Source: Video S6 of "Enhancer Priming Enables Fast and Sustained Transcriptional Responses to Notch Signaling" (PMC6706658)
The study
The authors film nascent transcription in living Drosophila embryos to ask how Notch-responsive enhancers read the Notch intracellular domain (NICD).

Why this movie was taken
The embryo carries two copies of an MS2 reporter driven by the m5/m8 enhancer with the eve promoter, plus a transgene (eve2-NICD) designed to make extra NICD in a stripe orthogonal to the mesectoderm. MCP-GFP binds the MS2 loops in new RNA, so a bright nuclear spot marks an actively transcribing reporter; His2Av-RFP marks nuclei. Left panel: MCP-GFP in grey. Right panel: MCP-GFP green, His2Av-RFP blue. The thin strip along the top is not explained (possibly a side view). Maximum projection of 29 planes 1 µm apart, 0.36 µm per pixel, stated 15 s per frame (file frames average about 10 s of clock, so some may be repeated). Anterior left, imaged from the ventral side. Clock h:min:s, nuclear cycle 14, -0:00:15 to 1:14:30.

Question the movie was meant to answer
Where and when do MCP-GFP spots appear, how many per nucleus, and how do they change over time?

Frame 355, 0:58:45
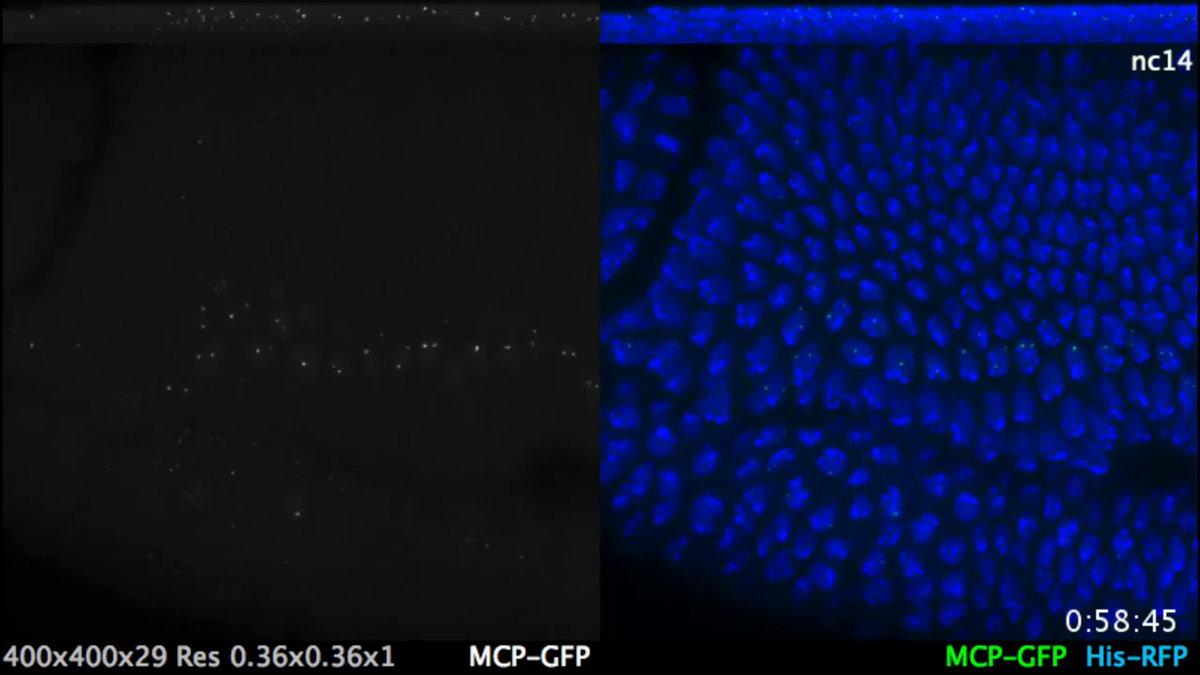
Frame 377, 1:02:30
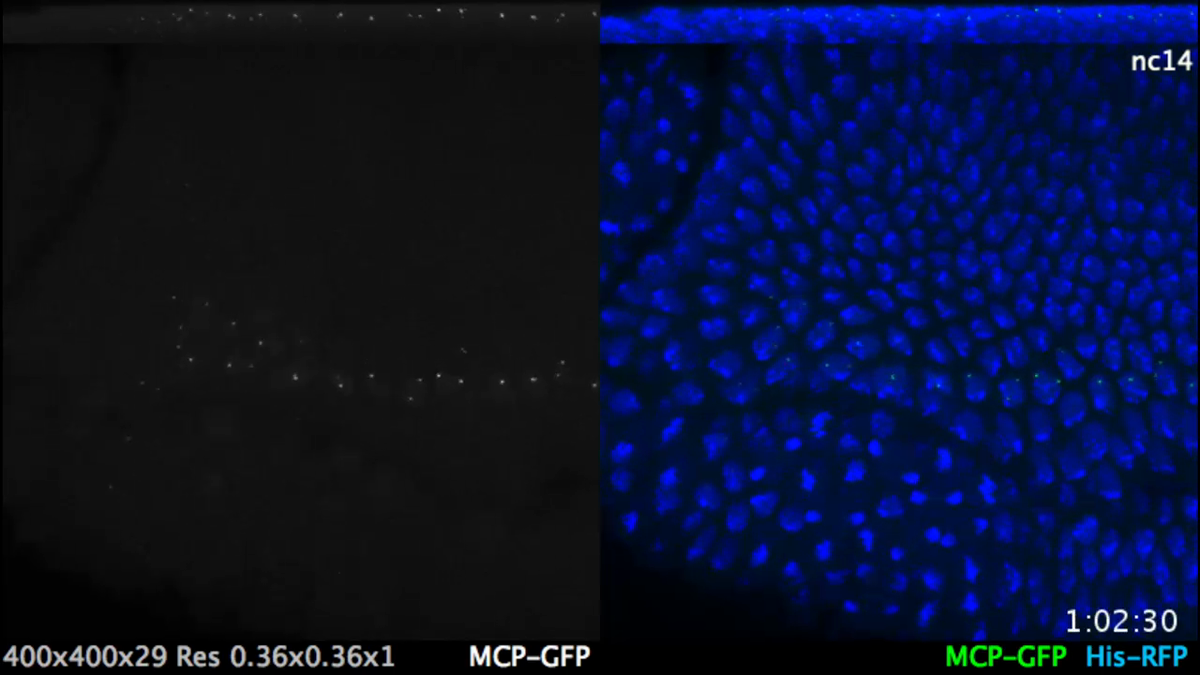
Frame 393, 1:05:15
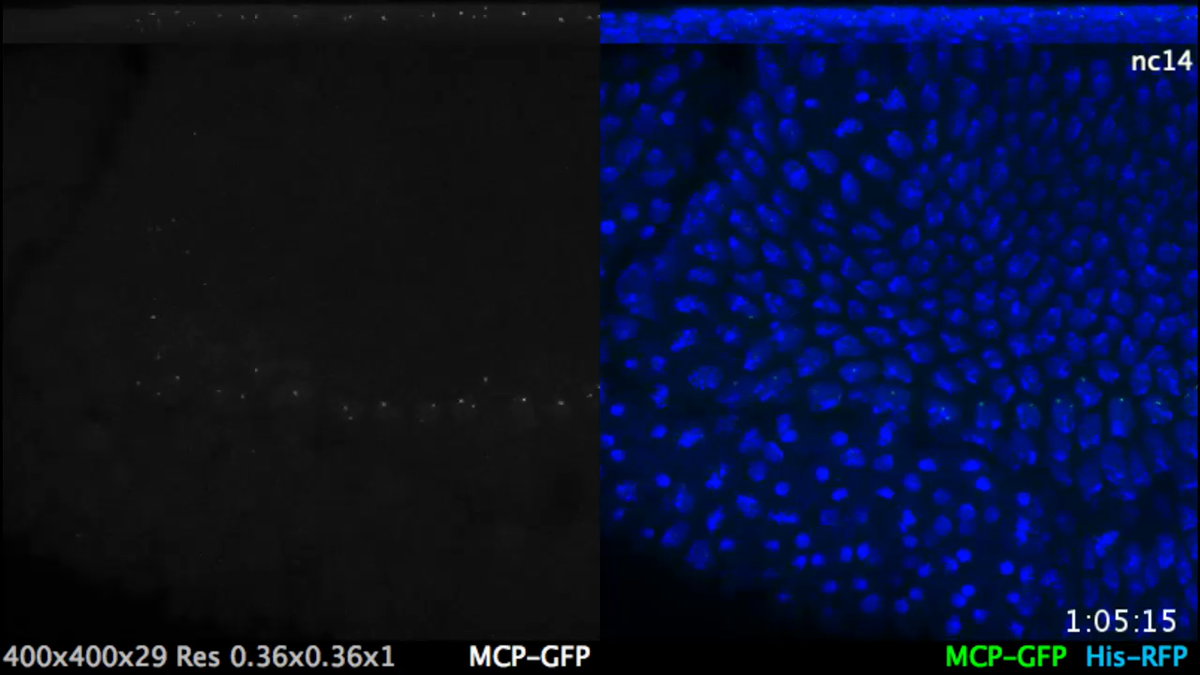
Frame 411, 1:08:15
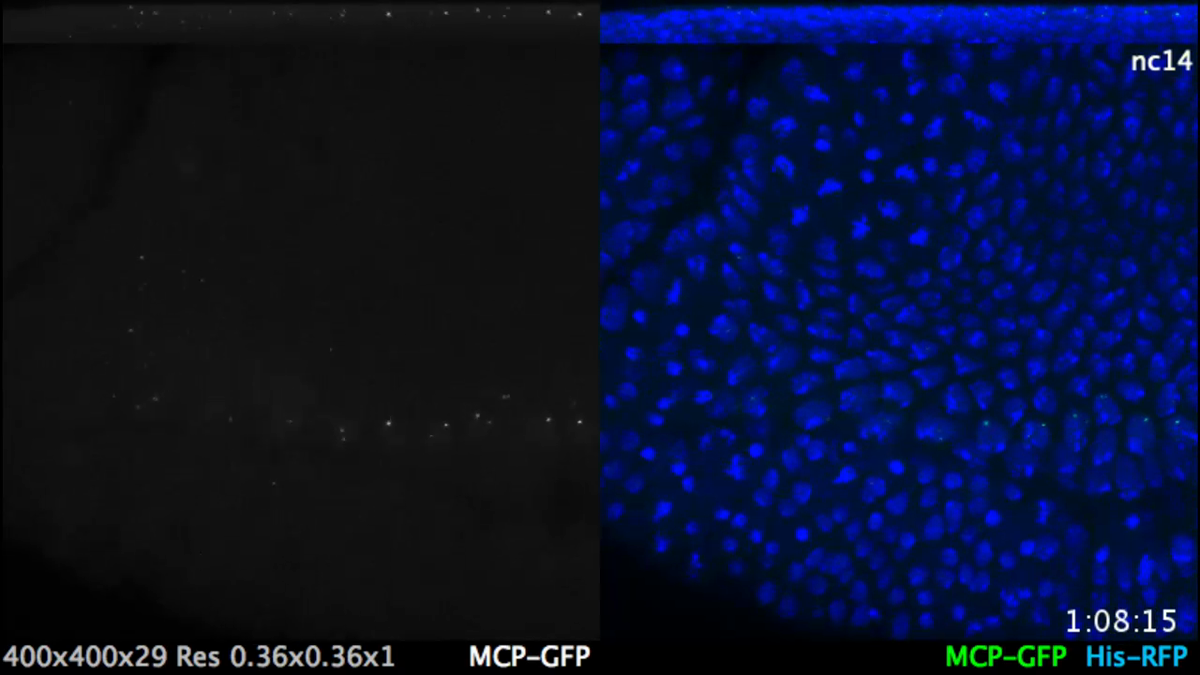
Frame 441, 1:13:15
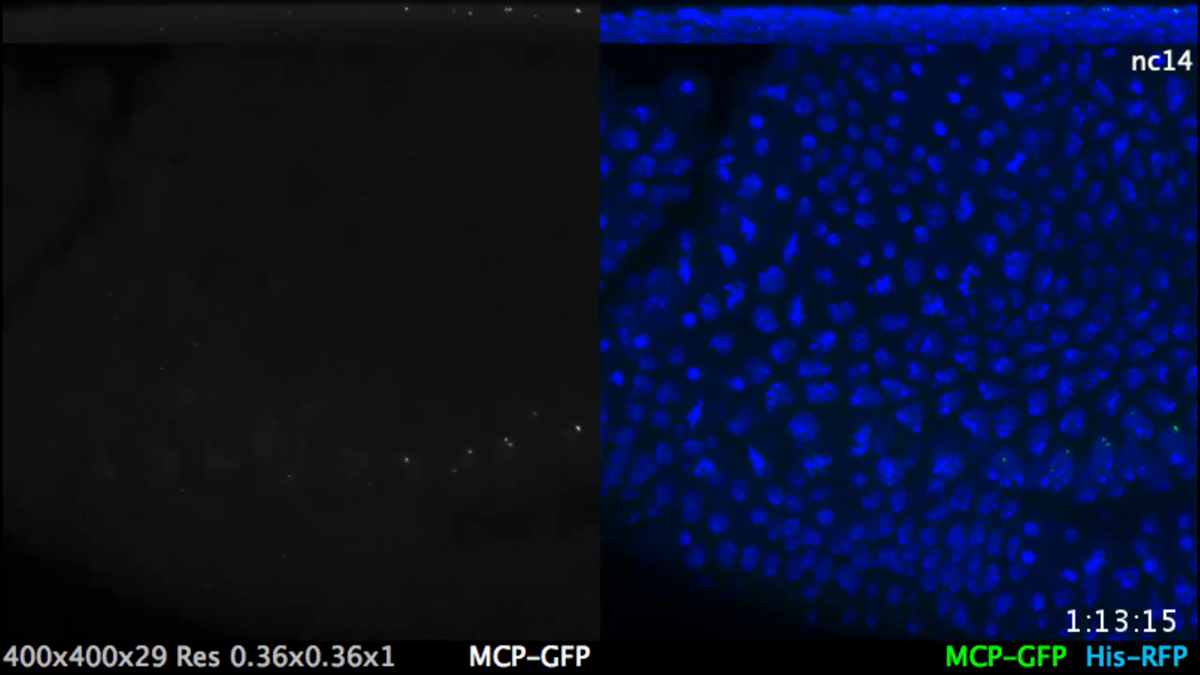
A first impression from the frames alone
First on, first off: the earliest-firing part of the row appears to go quiet first, partly before visible mitosis. Seen: bright row spots reach forward to the patch at 0:58:45-1:02:30. By about 1:05 the patch and adjoining row are dimmer, and the strong spots begin farther back. By 1:13 only posterior nuclei are strong. Condensation in the anterior row is first noted near 1:10:45, so some dimming seems to precede it. Inference: active time may be limited by falling NICD, Dorsal or Twist, by E(spl) feedback, or by an early preparation for division. Nuclei given early NICD may reach that limit sooner.

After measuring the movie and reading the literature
Front of midline row goes quiet first
In one fly embryo the front five followed nuclei of the midline-forming row lost their Notch reporter signal, or nearly did, while those behind stayed active, and three of four checked faded before their chromosomes visibly condensed; whether early Notch activity is the cause is untested.

Untested first: no experiment here holds position fixed while changing onset, blocks mitosis, or tracks row nuclei through condensation in the other movies. So the cause cannot be told. What follows is what one embryo shows.

Late in the movie the near mesectodermal row goes quiet from the front. All five anterior row nuclei followed had lost their spots or were faint by frame 448, while all five posterior seeds were still on (two of those seeds may share spots). The order within the anterior five is not strict. Summed signal falls about 90% in the front half of the field and 10% in the last quarter, but those bins include mesoderm and far-row spots and moving nuclei, so they exaggerate. Spots alive at frame 391 end later the farther back they lie (rho 0.57, n 31); from frame 361 the trend is not significant (p 0.09).

Three of four nuclei checked faded before their chromosomes visibly condensed. x250 dimmed 5 min ahead, with a weak spot until 1 min ahead. x300 collapsed 4.5 min ahead but kept a faint spot. x340 faded over 4 min and was gone about 1 min ahead. x205 kept its spot into condensation.

The proposed cause is open. Onset and ending both run roughly front to back, and the five ended nuclei were active for about 49-55 min, as a time limit would predict. But position, onset and closeness to mitosis run together, and posterior nuclei outlast the film. x370 started 1.5-2 min after x340 and x300 and was undimmed, though only at 53 min. Wild-type m5/m8 ends at a median near 59 min (Fig 1F), earlier than the 68-74 min here, so early NICD did not bring an earlier clock-time end.

Controls do not settle it. In Video S2 (sim, no eve2-NICD) signal lingers at the back and the row looks interphase as it goes quiet, yet the track test fails (p 0.35 or more). In Video S1, the wild type for this enhancer, the front is among the last to stop. S3 fails and S4 passes at one of three references.

The best reading is an ordinary end of the active period, with mitosis 14 removing the remainder. The paper states that transcription ceases 30-50 min after onset and that eve2-NICD causes an ectopic division in its stripe; its Fig S1G shows wild-type anterior traces ending early. Fig 3G-H stops at 60 min. Figs 2 and 4-7, later mmc1 pages and mmc8 were not opened as images. What is left is a front-first order in one embryo and three early-fading nuclei.

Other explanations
1. Early NICD makes a nucleus reach a time limit sooner. For: onset and ending both run roughly front to back; all five ended nuclei have active spans of about 49-55 min (two are minimum values, since onset was before frame 103). Against: x370 began 1.5-2 min after x340 and x300 and was undimmed at 53 min, weak evidence because that lies inside the range; wild-type medians (onset near 35, end near 59 min, Fig 1F) are earlier than the 68-74 min ends here, so the early start did not bring an earlier clock-time end, though that compares different embryos and one reporter copy with two. Position and onset are confounded. About 20%.
2. Mitosis alone. For: x205 keeps its spot into condensation; x300 keeps a faint one. Against: 3 of 4 fade first; S2 row goes quiet in apparent interphase. About 10%.
3. Shutdown in preparation for mitosis, before visible condensation. Fits x250, x300, x340; not separable here. About 10%.
4. Imaging (depth, bleaching, turning tissue). Posterior spots stay bright and His2Av stays visible in the same frames. Under 5%.

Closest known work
PMC6706658 (opened by passages and figures) is nearest: same reporter and genotype; reports the 30-50 min active period, asynchronous ends and the ectopic stripe division. Left as new: front-first order along the row in this one embryo and fading before condensation in 3 of 4 nuclei. PMC9183233 (opened by passages): the same reporter rises at gastrulation; the passages returned do not treat an anterior-first end or mitosis. PMC8897465, PMC9667882, PMC9262390: search abstracts only, not opened; mitotic bookmarking, transcription after mitotic exit, oriented mitotic-domain divisions; different questions.

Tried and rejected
Against the reading: end against x over all tracks gave nothing in the main movie (rho 0.10, p 0.25; late tracks rho 0.05, p 0.66). The same unrestricted test gave rho -0.17 (p 0.04) in S3, and rho 0.44 (p 0.01) for late tracks in S2, both mixed-tissue and with edge exits only roughly removed; the S2 result did not survive relinking (rho 0.04-0.20, p 0.35 or more). S1 was negative at all three references (rho -0.12 to -0.39, p 0.10 or more). S3 rho 0.03-0.19, not significant. S4 rho -0.06, 0.25 (p 0.03), 0.25 (p 0.09). Choosing late reference frames is what brings out the trend in the main movie; the earliest one is not significant (p 0.09). Automatic links broke and may swap alleles, so row nuclei were followed by optical flow and overlay. The condensation ratio catches x205 and x250 but is diluted by overlap at x300-340. Late views of S1 and S2 had to be reopened.

